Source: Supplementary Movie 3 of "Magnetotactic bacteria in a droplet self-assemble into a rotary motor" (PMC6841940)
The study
The authors enclose swimming magnetotactic bacteria (Magnetospirillum gryphiswaldense MSR-1, which carry a chain of magnetic particles along the body) in water droplets in hexadecane oil, apply a constant uniform horizontal magnetic field, and study how the bacteria and fluid move at different cell densities, field strengths and droplet sizes. The population is a roughly even mix of north-seeking and south-seeking cells.

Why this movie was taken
It is the intermediate density (about 10^15 bacteria per m3) in a series of low, intermediate and high densities. One droplet of radius 89 µm is seen at its equatorial plane, by phase contrast at x40, under a 4 mT field. The red arrow marked B gives the field direction (up). The 'north pole' is the droplet's top point, the 'south pole' its bottom point. There is no fluorescent marker; the movie's average image has been subtracted, so grey levels show departures from the average. Recorded at 25 frames per s; printed clock 0 to 14 s. Scale bar 20 µm.

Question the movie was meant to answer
How are the bacteria distributed and how do they move inside the droplet at this density under the field?

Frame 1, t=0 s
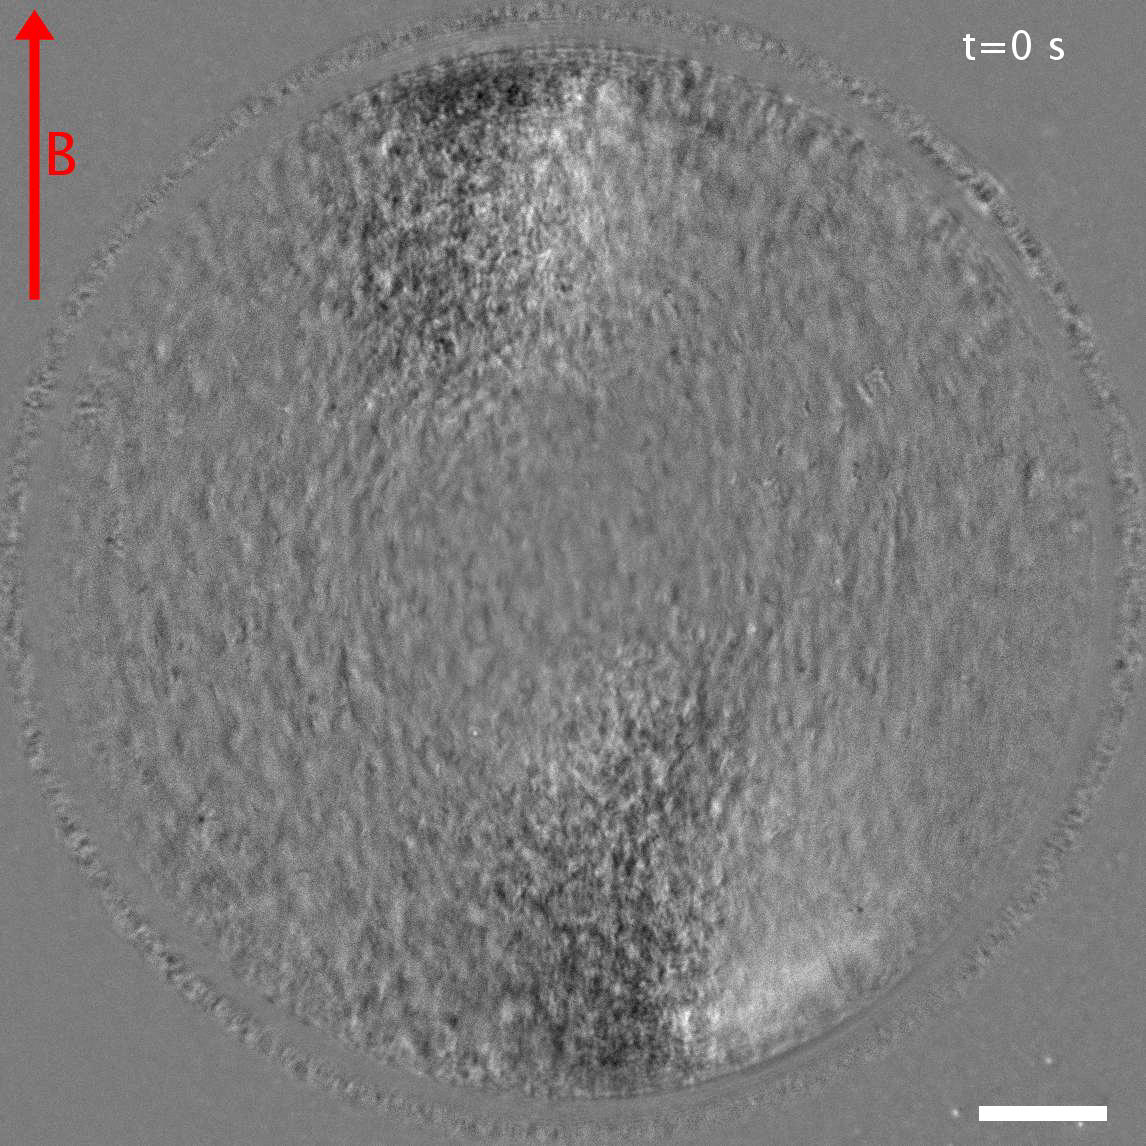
Each *M. gryphiswaldense* cell carries a chain of magnetite magnetosomes that acts as a compass needle. The field turns the cell but does not pull it along, since a uniform field exerts torque and no net force; flagella provide the propulsion. North-seekers should therefore swim to the north pole and south-seekers to the south pole, where the oil interface stops them while their flagella keep pushing fluid. The experiment asks how these opposed populations settle at intermediate density, and whether their combined pushing moves the fluid and each other.

The population already appears sorted into two polar crowds. Dense, grainy plumes reach roughly 55 to 70 µm inward from each pole rather than forming a thin layer. Cells may be queuing behind those at the wall, or stalled cells may be pumping fluid inward and carrying their neighbours back with it; in another magnetotactic species, wall-held cells form plumes in just this second way (PMC7419309). Dark patches probably mark more cells than average and bright patches fewer. Each dark plume has a bright neighbour on its right, suggesting that both crowds now sit to one side of their time-averaged positions and so are mobile. Fine streaks in the flanks run mostly along the field, consistent with aligned cells, while the centre is smoother, with fewer cells or less fluctuation. One frame cannot show swimming direction or flow.

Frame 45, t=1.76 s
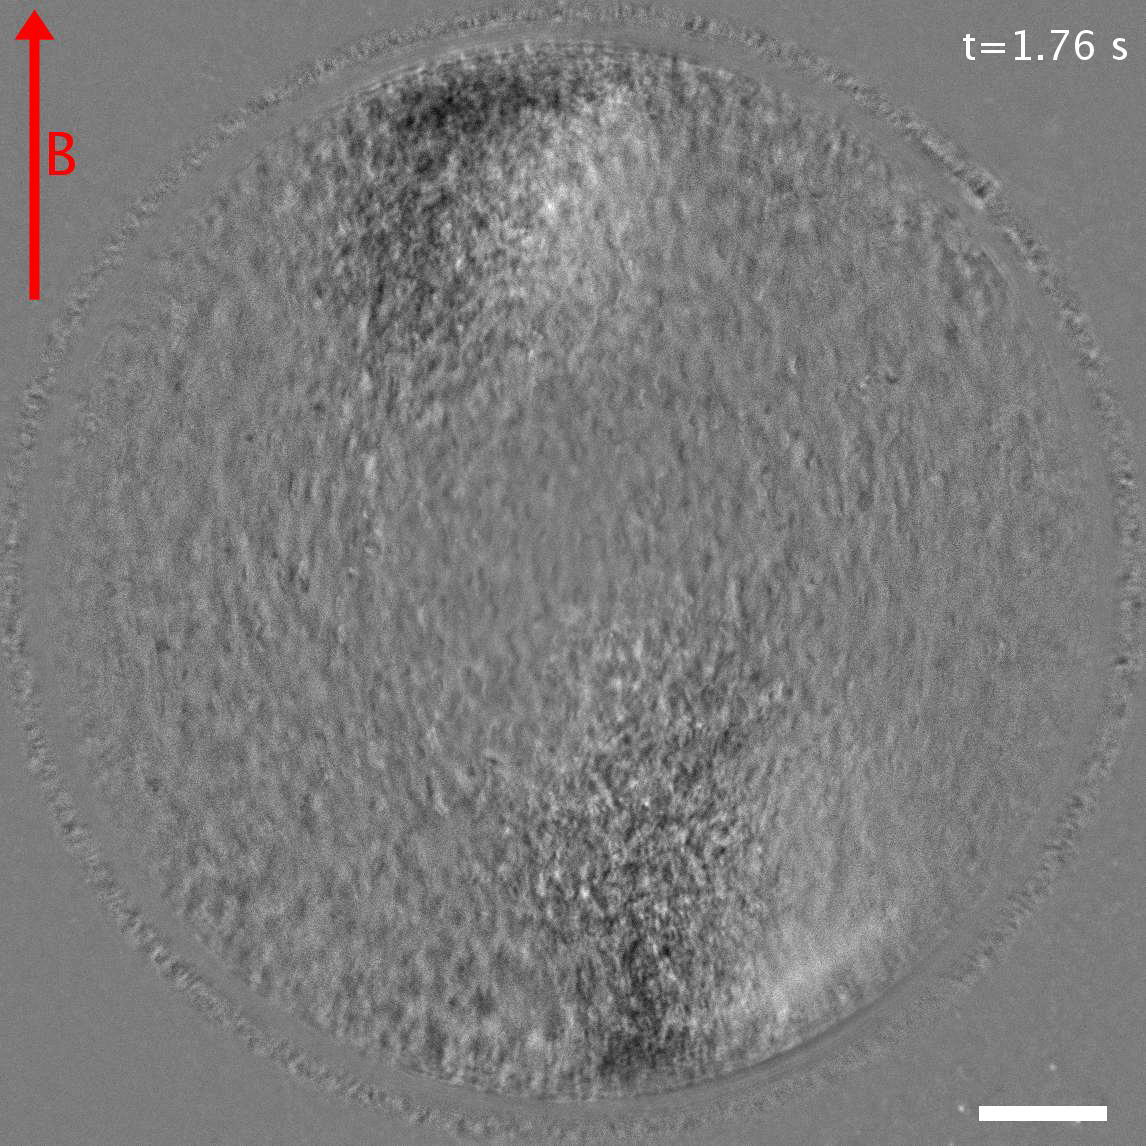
The southern crowd is an inward jet: its grain, the texture of many cells, travels away from the wall at up to about 16 µm/s. Cells are therefore being expelled from the pole they swim toward. MSR-1 typically swims at tens of micrometres per second, so if these cells still point at the wall, the fluid must be outrunning them. The likely pump is the stalled cells themselves, since in another magnetotactic species a cell held against a wall pushes fluid off it and draws fluid in along it (PMC7419309). Here too cells arrive down the crowd's left side at about 7 µm/s, sweep rightward along the wall at up to 10 µm/s, then turn inward.

The jet feeds a circulation. Net transport runs up the right flank, leftward above the centre and down the left flank at about 2 µm/s, so the cell population turns counterclockwise. A few single cells can be followed in the flanks, moving both along and against the net drift, as expected of a mixed population. The northern crowd shows no clear jet yet: cells climb its left side at about 6 µm/s.

The crowds themselves shift more slowly. The southern base narrows and moves about 8 µm rightward, and the northern wall end spreads a few micrometres leftward.

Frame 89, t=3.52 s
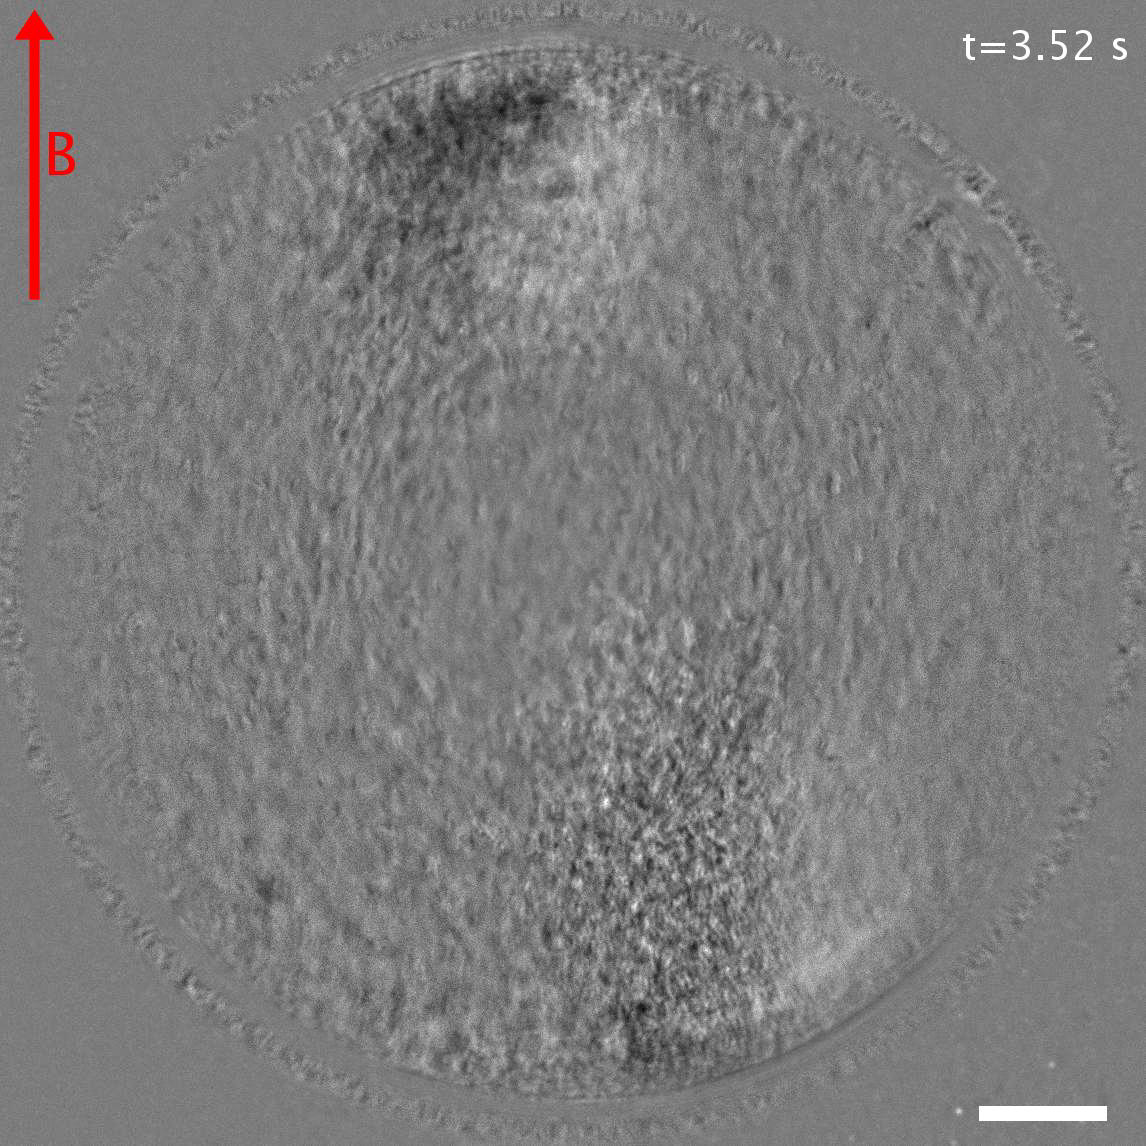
The two crowds hold their offset, north-seekers to the left of the north pole and south-seekers to the right of the south pole. The southern jet keeps expelling cells inward at about 12 to 14 µm/s along its right side, while others descend its left side at about 8 µm/s and are drawn rightward along the wall into its base. Its left edge shifts a few micrometres farther right and the dark column at its base weakens, so cells there probably spread out as this intake carries them along.

Net transport still runs up the right flank and down the left at nearly 2 µm/s. Streaks on the inner right side of the southern crowd tilt along this path, as expected of cells turned slightly off the field by shear while magnetic torque limits the tilt.

The north pole does not follow the same vortex. Cells climb the northern crowd's left side at about 7 µm/s and run rightward along the wall at about 5 µm/s, a clockwise turn, and a weak inward return appears beside the crowd. So the counterclockwise circulation fills the lower droplet and centre, while a smaller opposite turn occupies the north, probably driven by the north-seekers' own pumping. The northern crowd's inward tail fades and its grain softens while its wall-side core remains; it may be thinning or leaving the focal plane.

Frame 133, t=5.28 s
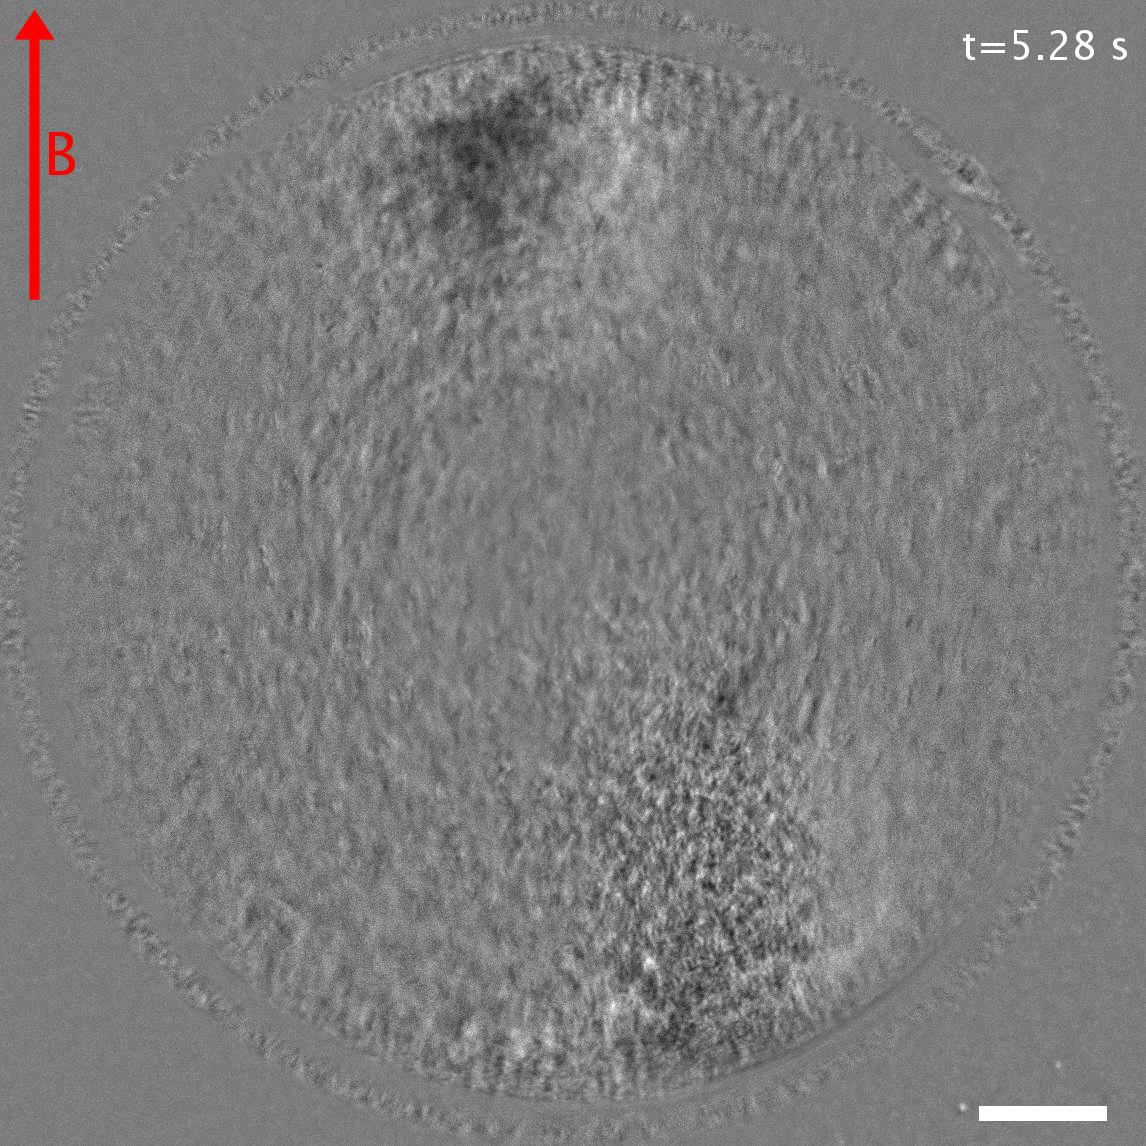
Both crowds now work as jets with the same handedness at the wall, so their motions are coupled to local flow rather than to one another as mirror images. The southern crowd slides about 8 µm farther from the south pole along the right-hand wall, reaching the same depth as before. Cells keep descending its left side and running rightward along the wall at about 8 µm/s before leaving inward at about 9 µm/s, slower than earlier. The wall it leaves behind, close to the pole itself, turns brighter, probably because cells there have thinned out. The crowd thus moves a few micrometres per second, slower than the cells passing through it, as would happen if intake from the pole side continually shifts the place where cells collect.

In the later part of the interval the northern crowd's outer left edge draws in toward its pole, leaving a narrower, more compact core. Cells there climb the left side and run rightward along the wall at nearly 7 µm/s, then return inward at 5 to 6 µm/s on the pole side. This wall flow is the likeliest reason the edge draws in, though cells moving out of the focal plane could look the same. Curved streaks skirt the smooth centre, where the net counterclockwise transport persists at about 2 µm/s.

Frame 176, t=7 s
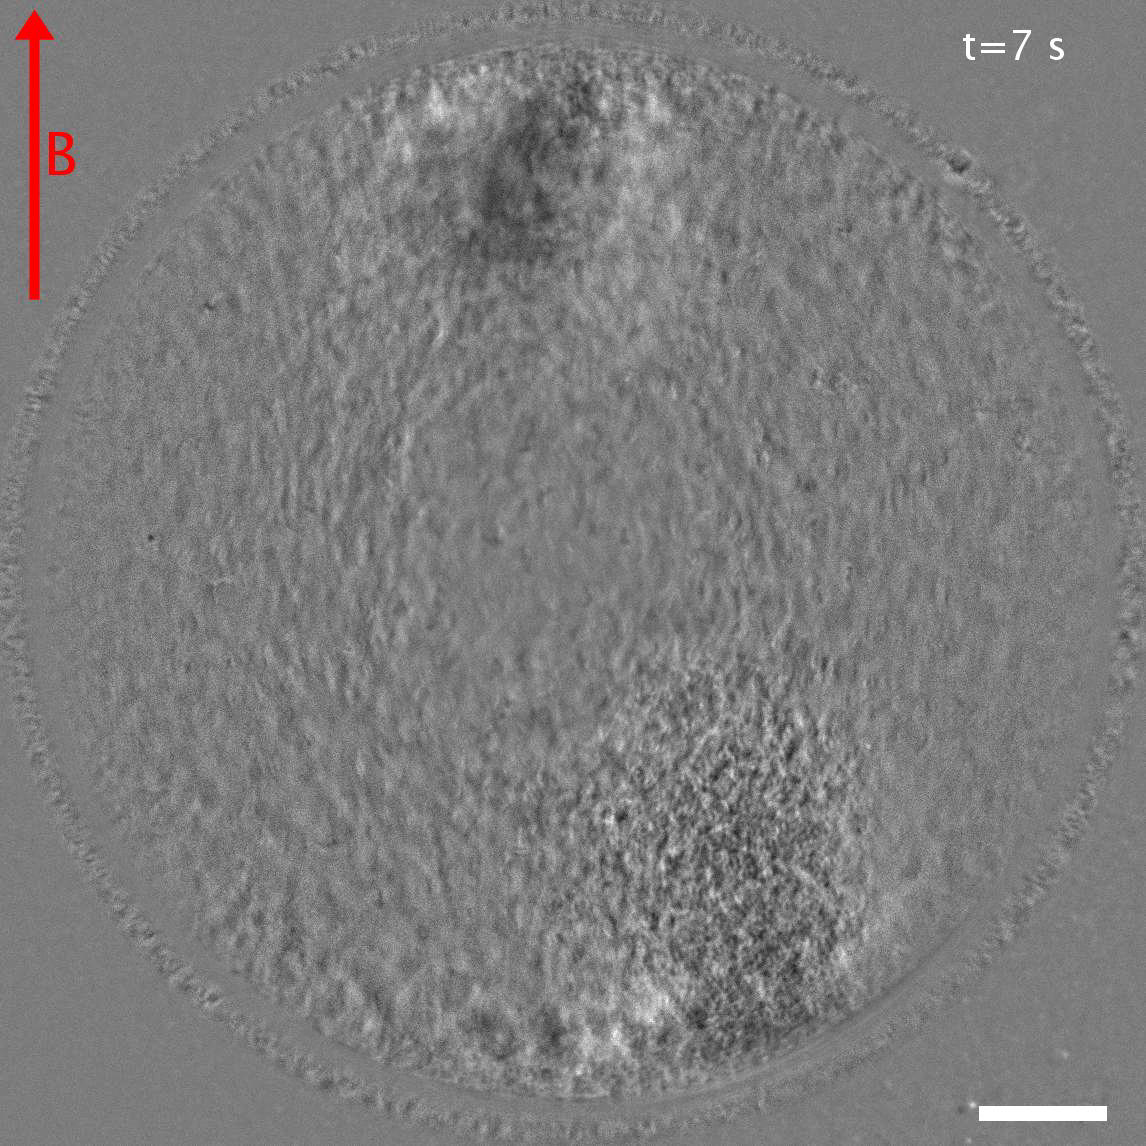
South-seekers continue to be displaced away from their pole, while north-seekers are carried toward theirs. The southern crowd's bulk slides another 8 µm or so along the right-hand wall and broadens, its depth unchanged. Cells still enter along the wall from the pole side at about 8 µm/s and leave inward at 9 to 10 µm/s. Bright gaps deepen in its wake, with small dark clumps beside the south pole, perhaps stragglers or newly arriving cells.

The northern core shifts a similar distance rightward, and its wall end now nearly meets the pole while its inner end still trails left. Wall transport there is rightward, up to 8 µm/s, so flow is carrying these cells rather than alignment alone returning them to the farthest wall point. An inward jet of 7 to 8 µm/s now runs down the crowd's pole side.

Both crowds move the same way because each is fed along the wall from its left and empties inward on its right. Seen around the droplet, that is a counterclockwise turn in the south and a clockwise one in the north, so two recirculations share the space. The southern one is the larger: net transport runs up the right flank at 2 to 3 µm/s, but on the left flank the downward drift has weakened below 1 µm/s.

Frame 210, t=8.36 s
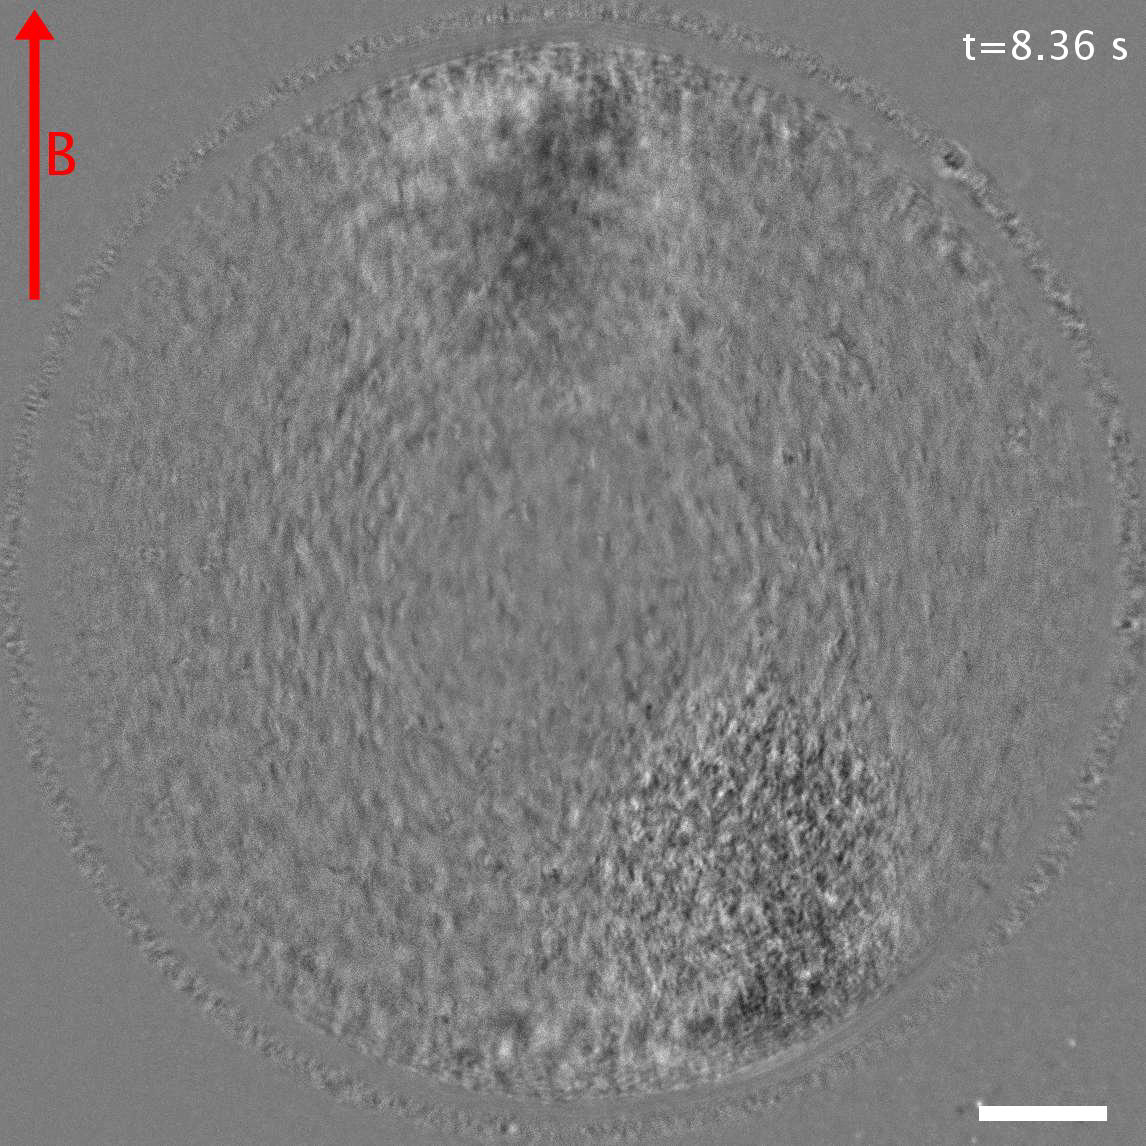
The south-seekers are still being carried away from their pole: their crowd slides about another 5 to 8 µm along the right-hand wall, at a similar pace to before. Its inner-left face slopes along the curve of the smooth centre, and streaks there tilt with it. Cells stream down that face at about 8 µm/s, turn rightward at the wall and leave inward along the far side at 6 to 9 µm/s, so shear in this loop is probably turning the cells on the crowd's inner edge. The bright wake and dark clumps beside the south pole fade, so cell density there is probably evening out.

The north-seekers' wall end shifts about 5 µm right, reaching or just passing the pole, while a more diffuse tail stretches inward and left. Wall transport at the north pole is rightward at up to 7 µm/s, matching the shift, and an inward jet of similar speed leaves the wall and runs beside and below the core. The tail is therefore probably made of cells carried off the wall rather than cells waiting to reach it. Average subtraction may also make this crowd look fainter as it nears its usual position.

Streaks form a clearer ring around the quiet centre. Net transport around it is still counterclockwise, mostly from the right flank rising at 2 to 3 µm/s; the left flank has almost no net drift, with cells moving both ways.

